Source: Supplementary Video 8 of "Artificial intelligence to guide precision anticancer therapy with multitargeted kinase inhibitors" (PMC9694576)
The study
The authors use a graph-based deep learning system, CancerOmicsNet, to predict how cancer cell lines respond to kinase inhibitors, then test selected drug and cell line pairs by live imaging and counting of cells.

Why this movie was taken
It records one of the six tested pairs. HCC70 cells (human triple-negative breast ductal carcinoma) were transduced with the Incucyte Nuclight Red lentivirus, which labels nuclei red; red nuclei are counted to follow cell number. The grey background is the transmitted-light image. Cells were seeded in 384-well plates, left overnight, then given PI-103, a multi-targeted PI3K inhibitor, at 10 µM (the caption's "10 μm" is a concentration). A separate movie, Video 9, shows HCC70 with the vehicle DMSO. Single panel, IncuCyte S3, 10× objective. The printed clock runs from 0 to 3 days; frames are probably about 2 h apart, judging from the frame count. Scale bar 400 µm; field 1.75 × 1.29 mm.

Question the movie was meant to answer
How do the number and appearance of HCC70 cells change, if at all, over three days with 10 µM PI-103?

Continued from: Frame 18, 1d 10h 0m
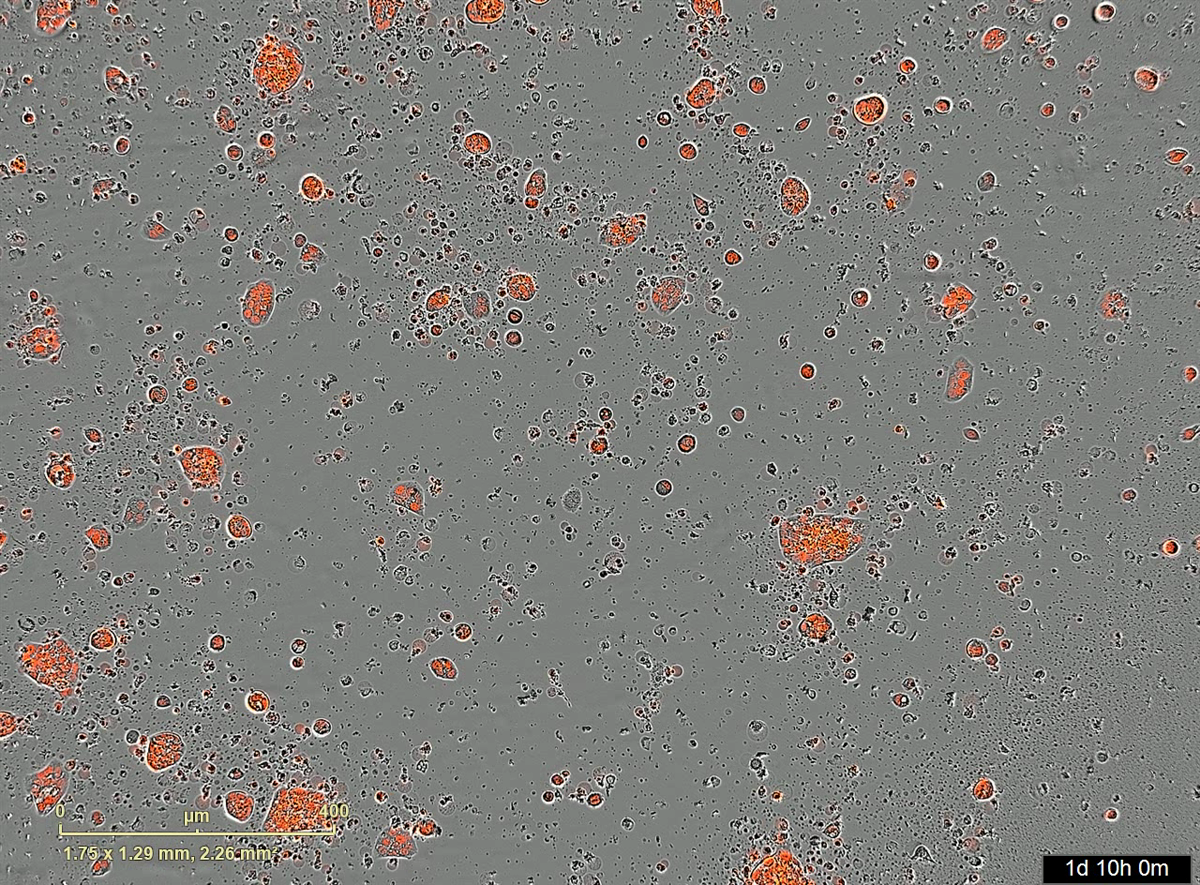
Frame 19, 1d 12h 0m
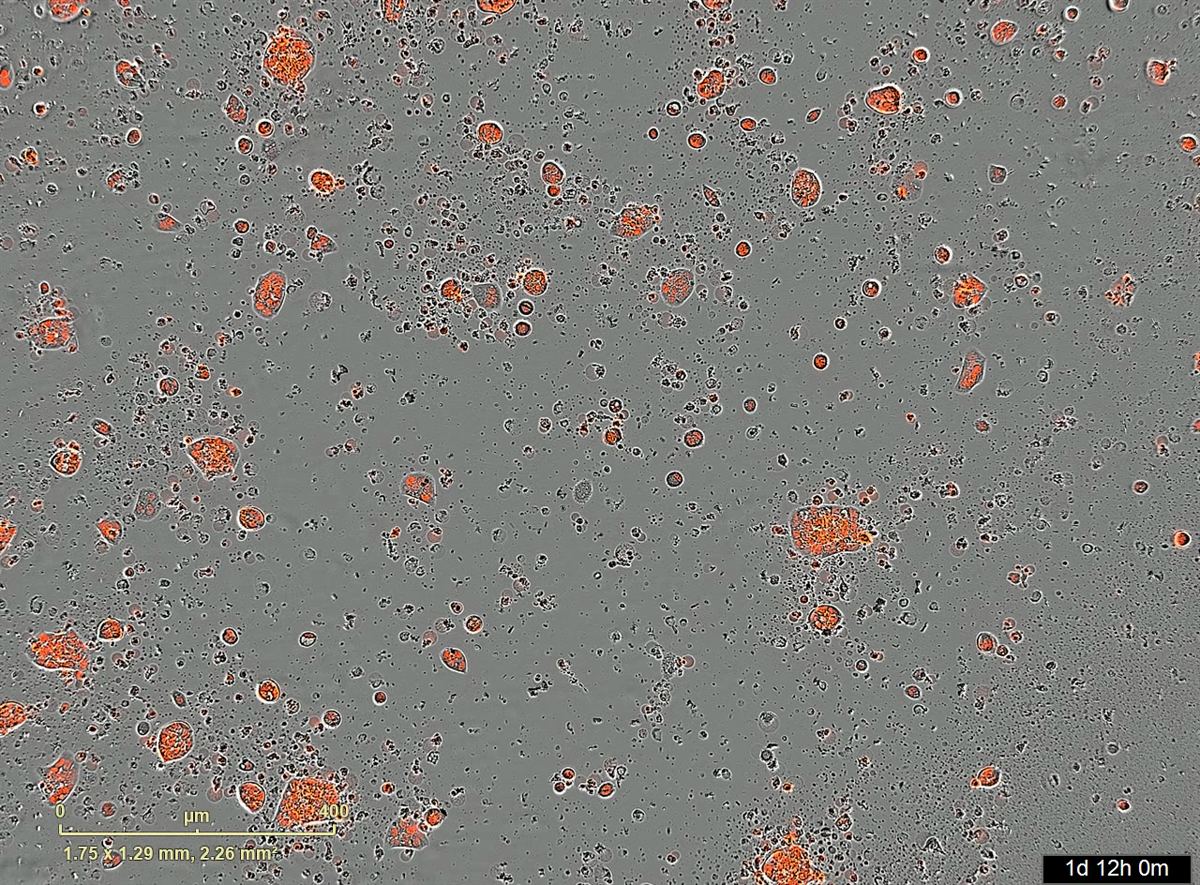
The HCC70 culture keeps losing material patchily while its surviving islands remain contractile and attached. A small flat group toward the right edge draws into an irregular cluster of labelled bodies, probably dying, although tight contraction could look similar. The lower-left island that had a pointed lower corner retracts it and widens, leaving its lower border ragged beside small labelled bodies, so some cells may be shedding.

The large right-hand island loses the thin margin on its right side, and a bright, rounded labelled lobe bulges out there. This looks like a cell or small cell group rounding up and being squeezed from the island, either because it is dying or because its neighbours contract around it.

Other groups still work mechanically. The island just above the lower-left one sharpens its corners along a thin margin, and some round clumps become angular or tapered, so adhesions still bear actomyosin tension after 36 h of recording. The round left-edge clump now has a smoother border with bodies sitting against it, which weakens my reading of its knobbly outline as blebbing. I see no clear divisions or net expansion, consistent with suppressed PI3K/mTOR-driven growth, but not proof of it.

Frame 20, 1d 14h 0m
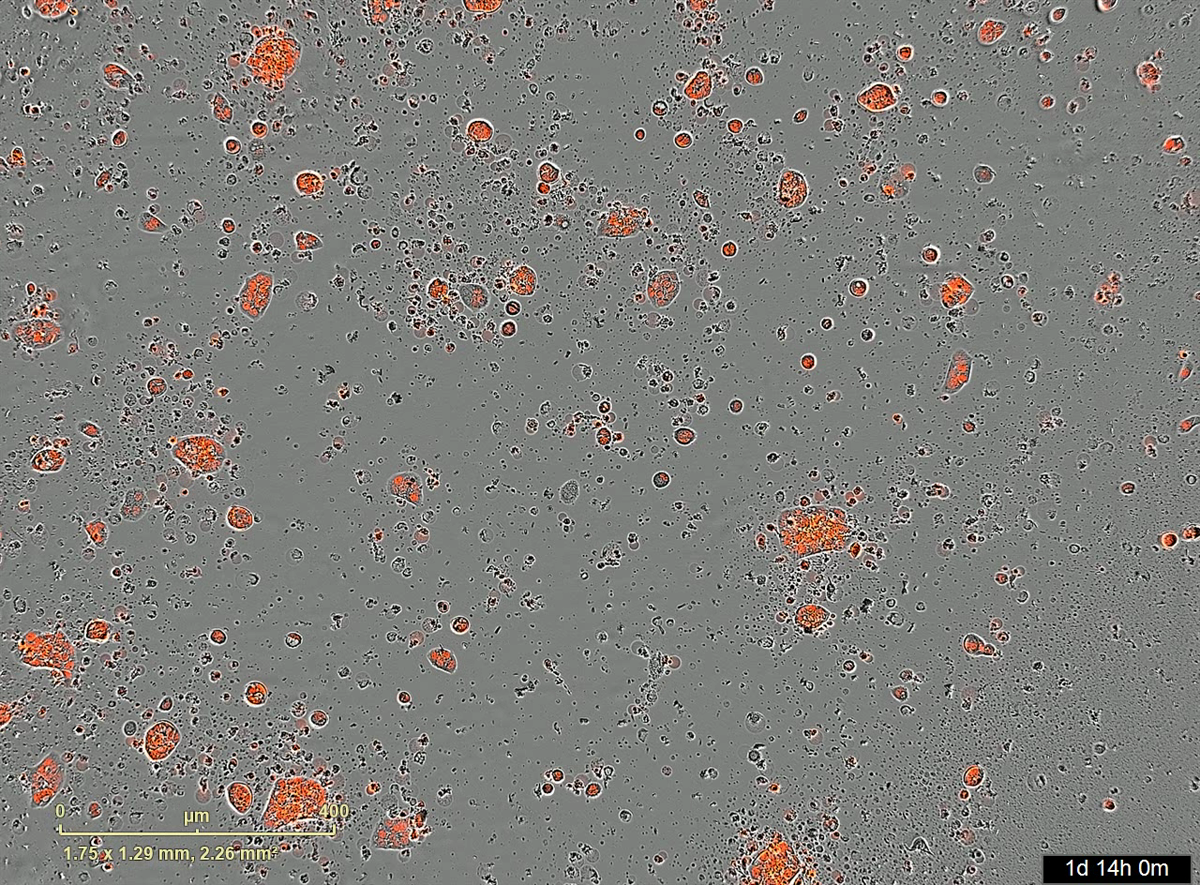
The large right-hand HCC70 island now sheds labelled material, the clearest loss from an intact island so far. The bright lobe on its right side separates as a distinct round body, while the island's labelled area drops from about 5,000 to 4,000 µm². The body keeps its label, so it could be a rounded live cell, a small group or a dying one; it nevertheless shows that at least some of the bodies around islands come from them.

Elsewhere the culture mostly holds steady. The lower-left island that had a ragged lower border draws it back into a pointed corner, taking in some of the labelled material beside it. This weakens my suggestion that it was shedding cells there and shows that its adhesions still bear traction. The round left-edge clump flattens into an oval, whereas the island to its right softens its corners, so protrusion and contraction continue side by side.

The irregular cluster near the right edge stays as separate labelled bodies, which favours death over tight contraction. Pale spots stand out more inside several clumps. PI-103 induced autophagy in glioblastoma cells (PMC8582108), so vacuoles are possible, but gaps between overlapping nuclei or a small focus change could look the same. I see no clear divisions or net expansion.

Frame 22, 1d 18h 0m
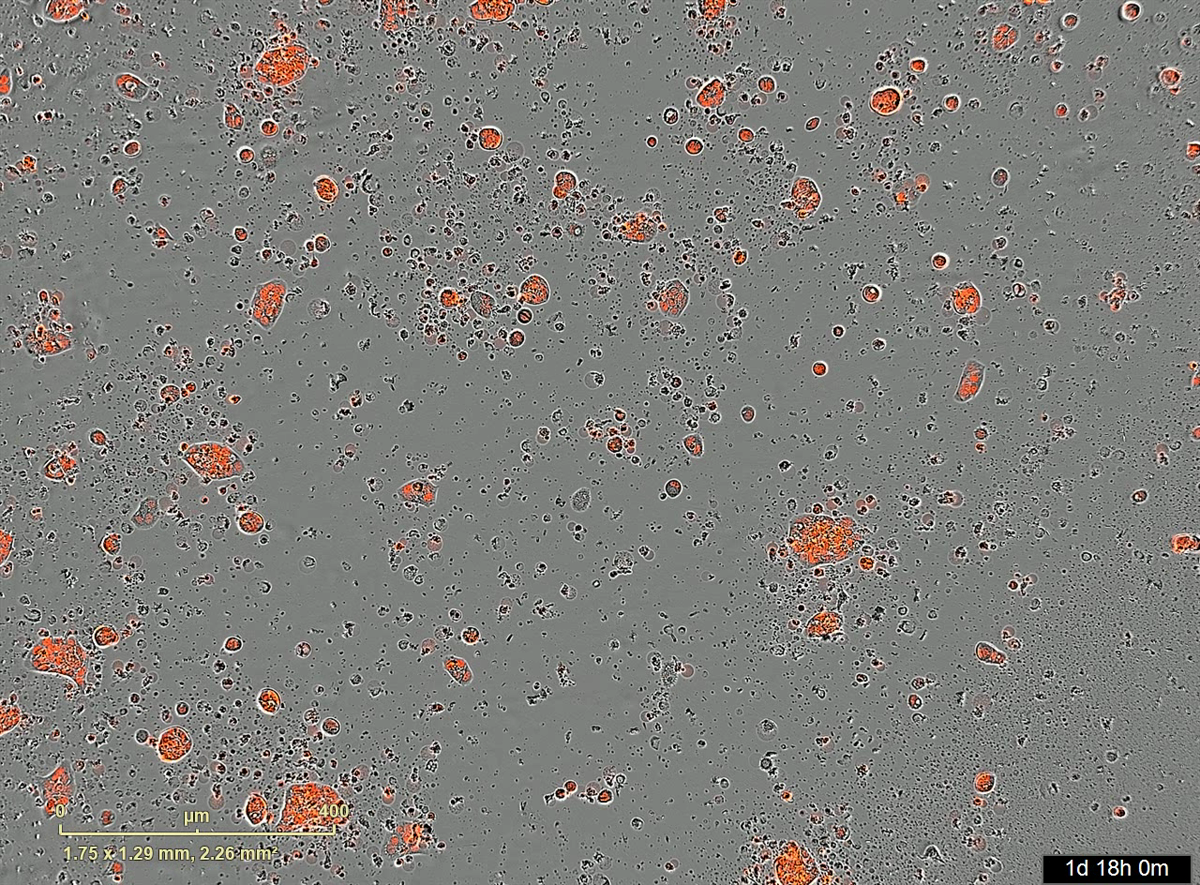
The surviving HCC70 islands keep reshaping without net growth, while a few groups lose integrity, so at 1d 18h PI-103 still looks more growth-suppressing than rapidly lethal. The large top-left island changes from round to wide and angular, and the large island left of centre draws out into a lens with a tapered end and thin margin. Both imply that adhesions still hold while actin-driven protrusion and contraction work against them. Other groups contract instead: an elongated island at upper right becomes round and phase-bright, and a small triangular one at left rounds by 1d 16h, then tightens further.

The left-edge clump that had flattened into an oval becomes ragged by 1d 18h, with bodies around it. It may be breaking up or shedding dying cells, although renewed spreading is possible. The irregular cluster near the right edge stays fragmented, supporting its earlier reading as death. Labelled material appearing at the left edge enters through a field shift, so it is not growth. I see no clear divisions.

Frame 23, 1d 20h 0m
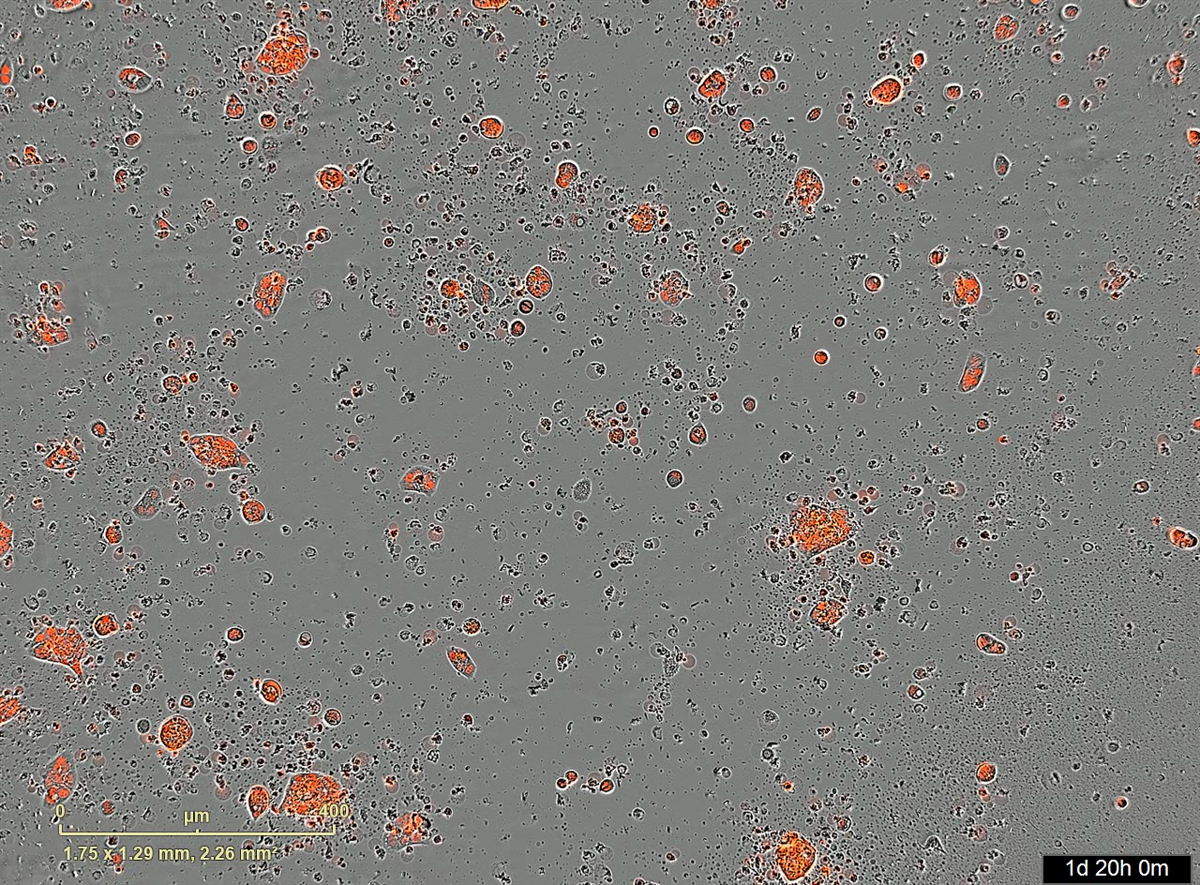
The surviving HCC70 islands still pull on the plastic under PI-103, while erosion reaches further groups. The lower-left island with the pointed corner stretches that corner into a narrow tail and thins, so its nuclear label separates into clearer patches; this is spreading under traction, not more nuclei. The lens-shaped island left of centre keeps its taper, and a round clump at upper right becomes a tapered oval. The large top-left island, by contrast, draws back from its angular shape toward a rounder one, so that spreading was short-lived.

The oval island just right of centre loses its smooth outline and becomes a ragged cluster of labelled bodies, probably dying or shedding, though it could recover as other islands have. The large right-hand island loses more area, and labelled bodies press out along its left border, much as the bright lobe did on its right. The small island below it stays compact and slightly elongated among loose bodies. The ragged left-edge clump does not re-form a sheet, which favours breakup over renewed spreading. I see no clear divisions or net expansion, so patchy loss without replacement remains the best reading.

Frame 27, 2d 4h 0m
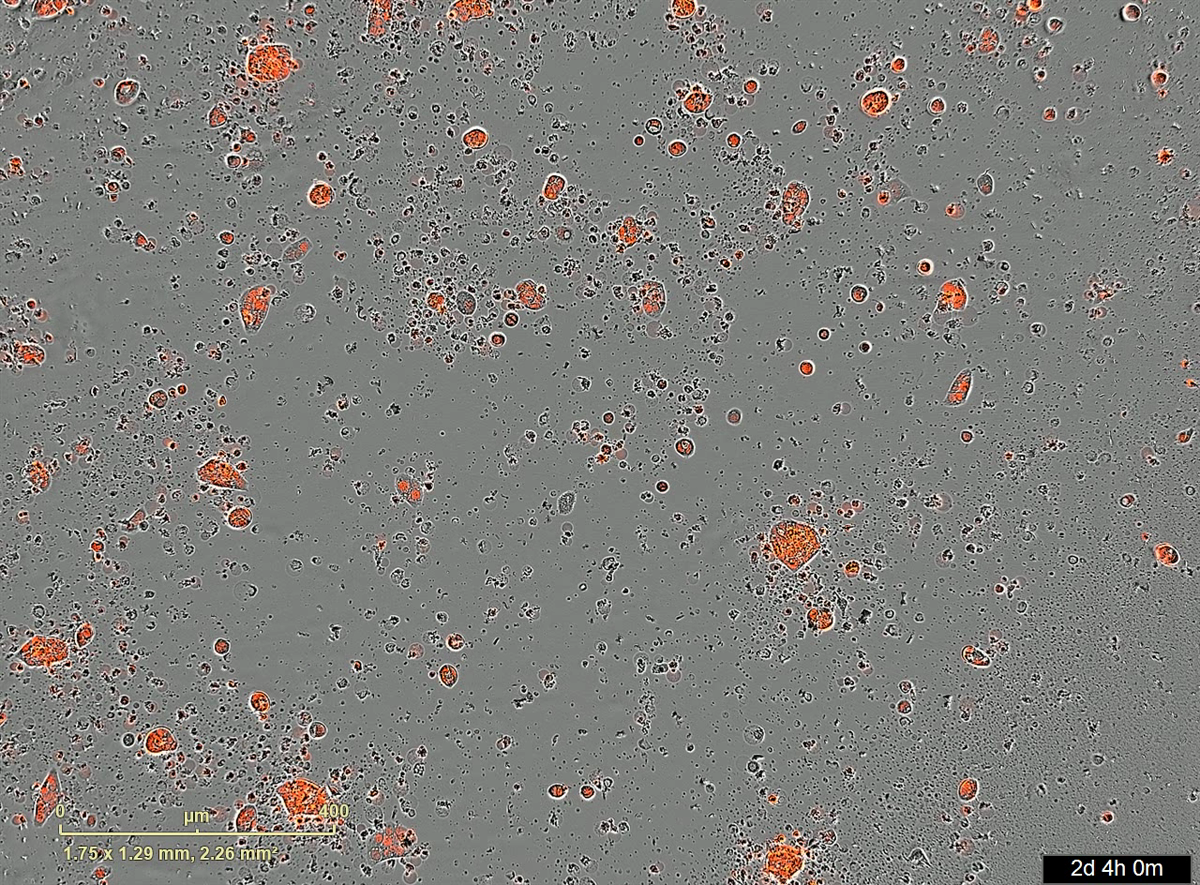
The surviving HCC70 islands mostly contract over these eight hours, while more small groups break down; labelled area in the field falls by about 16%, so loss under PI-103 continues. The lower-left island holds its tail until 1d 22h, then pulls it in by 2d 0h and becomes more compact. The lens-shaped island left of centre stretches into a spindle by 2d 2h, then shortens abruptly, as expected if one end loses adhesion while actomyosin keeps pulling. The large right-hand island also smooths into a compact polygon, so its cells still cohere.

A round clump near the left edge shrinks into small pieces, and a tapered group at the upper-right edge becomes a lumpy cluster by 2d 4h; both are probably dying. A small flat group between the left and right islands instead casts off dark bodies at 2d 0h to 2d 2h, yet keeps a thin spread margin around two intact labelled nuclei. Removing dead neighbours while the remaining cells stay attached would look like this.

Elsewhere a cell group near the right narrows into a spindle, so traction persists. The ragged oval island right of centre regains part of its outline, which weakens my reading that it was dying. I see no clear divisions or net expansion.

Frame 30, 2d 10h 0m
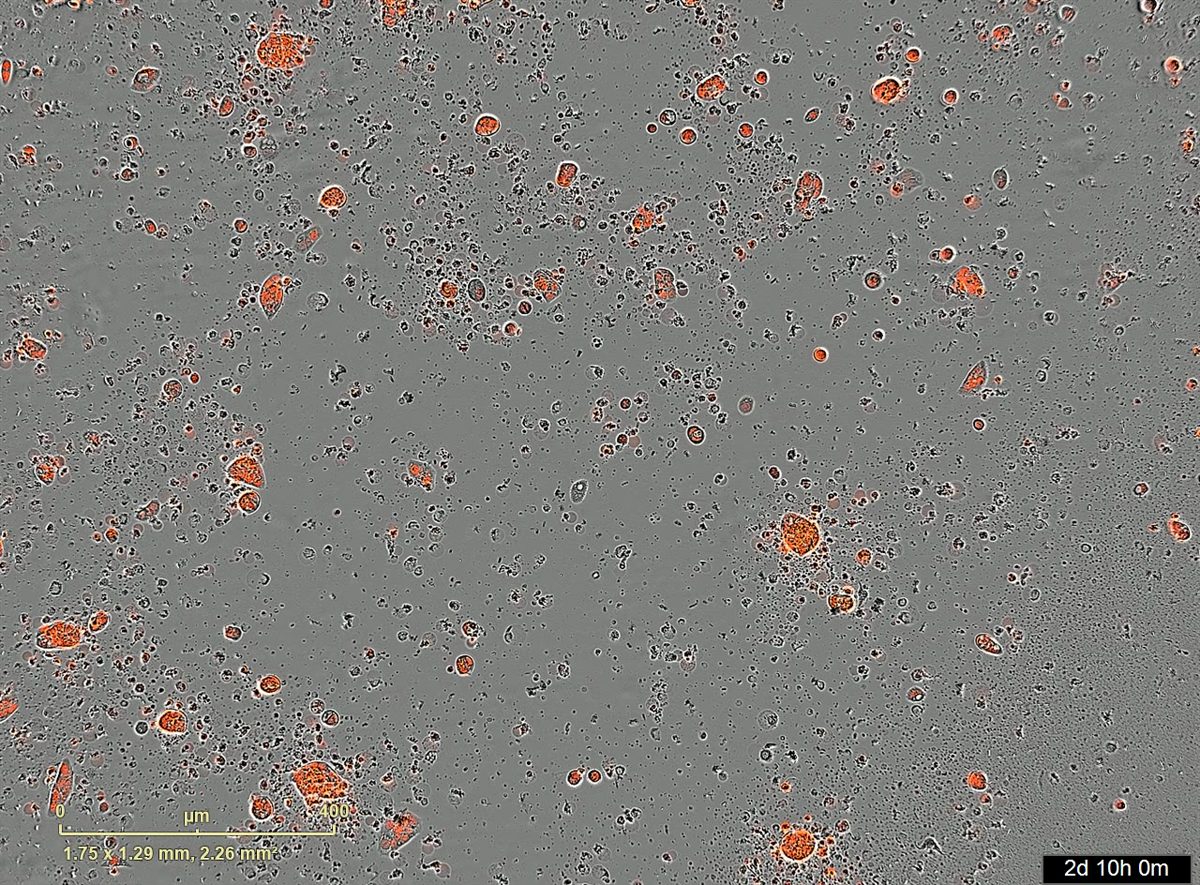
The surviving HCC70 islands mainly tighten over these six hours, so their actomyosin still works while the culture gains no area. The large right-hand island rounds from a polygon into a smaller, smooth ball by 2d 8h, its labelled area falling from about 3,300 to 2,500 µm², and the big island at the bottom edge does the same. Loss of PIP3-driven protrusion could favour this, though weakening adhesion would look similar.

Traction persists elsewhere. The former lens-shaped island left of centre pulls in its tail and abuts the round clump below it by 2d 6h; the two stay pressed together without merging. A round clump at upper right draws into an oval, and the lower-left spindle narrows but stays stretched.

The small flat group keeps its thin margin around two labelled nuclei throughout; by 2d 10h a dark body sits on one end, so its outline looks more ragged, but both nuclei remain. I see no clear divisions, and most islands keep their label, consistent with growth suppression and slow attrition.

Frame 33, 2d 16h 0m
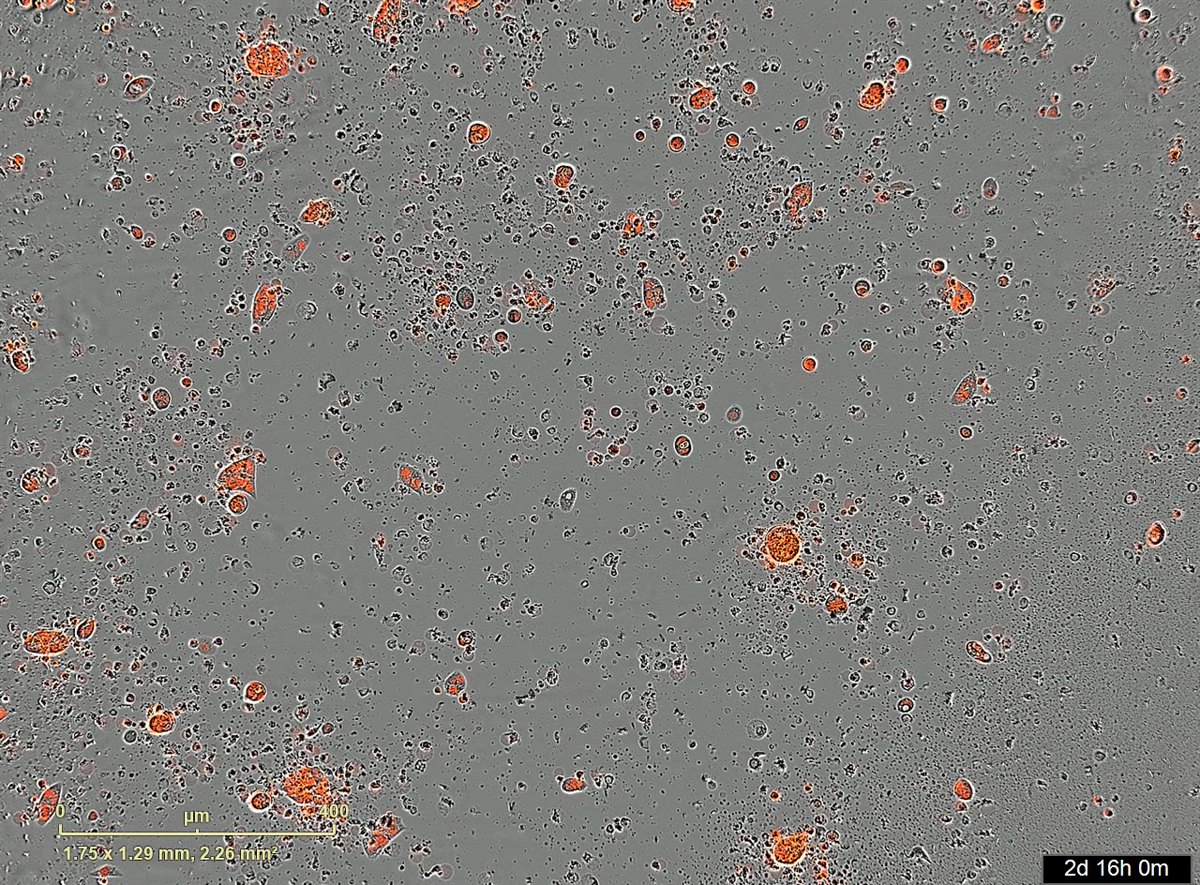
Several HCC70 survivors re-attach and spread here, so under PI-103 adhesion still works in cells that have stayed round for many hours. At lower left, a small round labelled cell or tight cluster becomes lobed at 2d 10h, then flattens. By 2d 12h to 2d 14h a thin, pale cell lies on the plastic with one clear labelled nucleus, flanked by small labelled bodies, and the nucleus is still there at 2d 16h. It pales because it thins out, not because it dies. The small bodies are probably dying neighbours or cast-off fragments; they are much smaller than the flat cell, which argues against a division.

The island left of centre sharpens into a concave triangle above the round clump by 2d 12h and holds it, as expected of actomyosin pulling against firm corner adhesions. A round clump below centre flattens into an angular shape, and two round cells near the bottom join into one spread pair. They could be recent daughters, but I saw no division.

The small two-nucleus group regains a clear, flat margin, so its raggedness was temporary. The large lower-left island loses its crisp border, suggesting either shedding or spreading. Labelled area still slips by about 5%, so these local recoveries do not amount to net expansion.

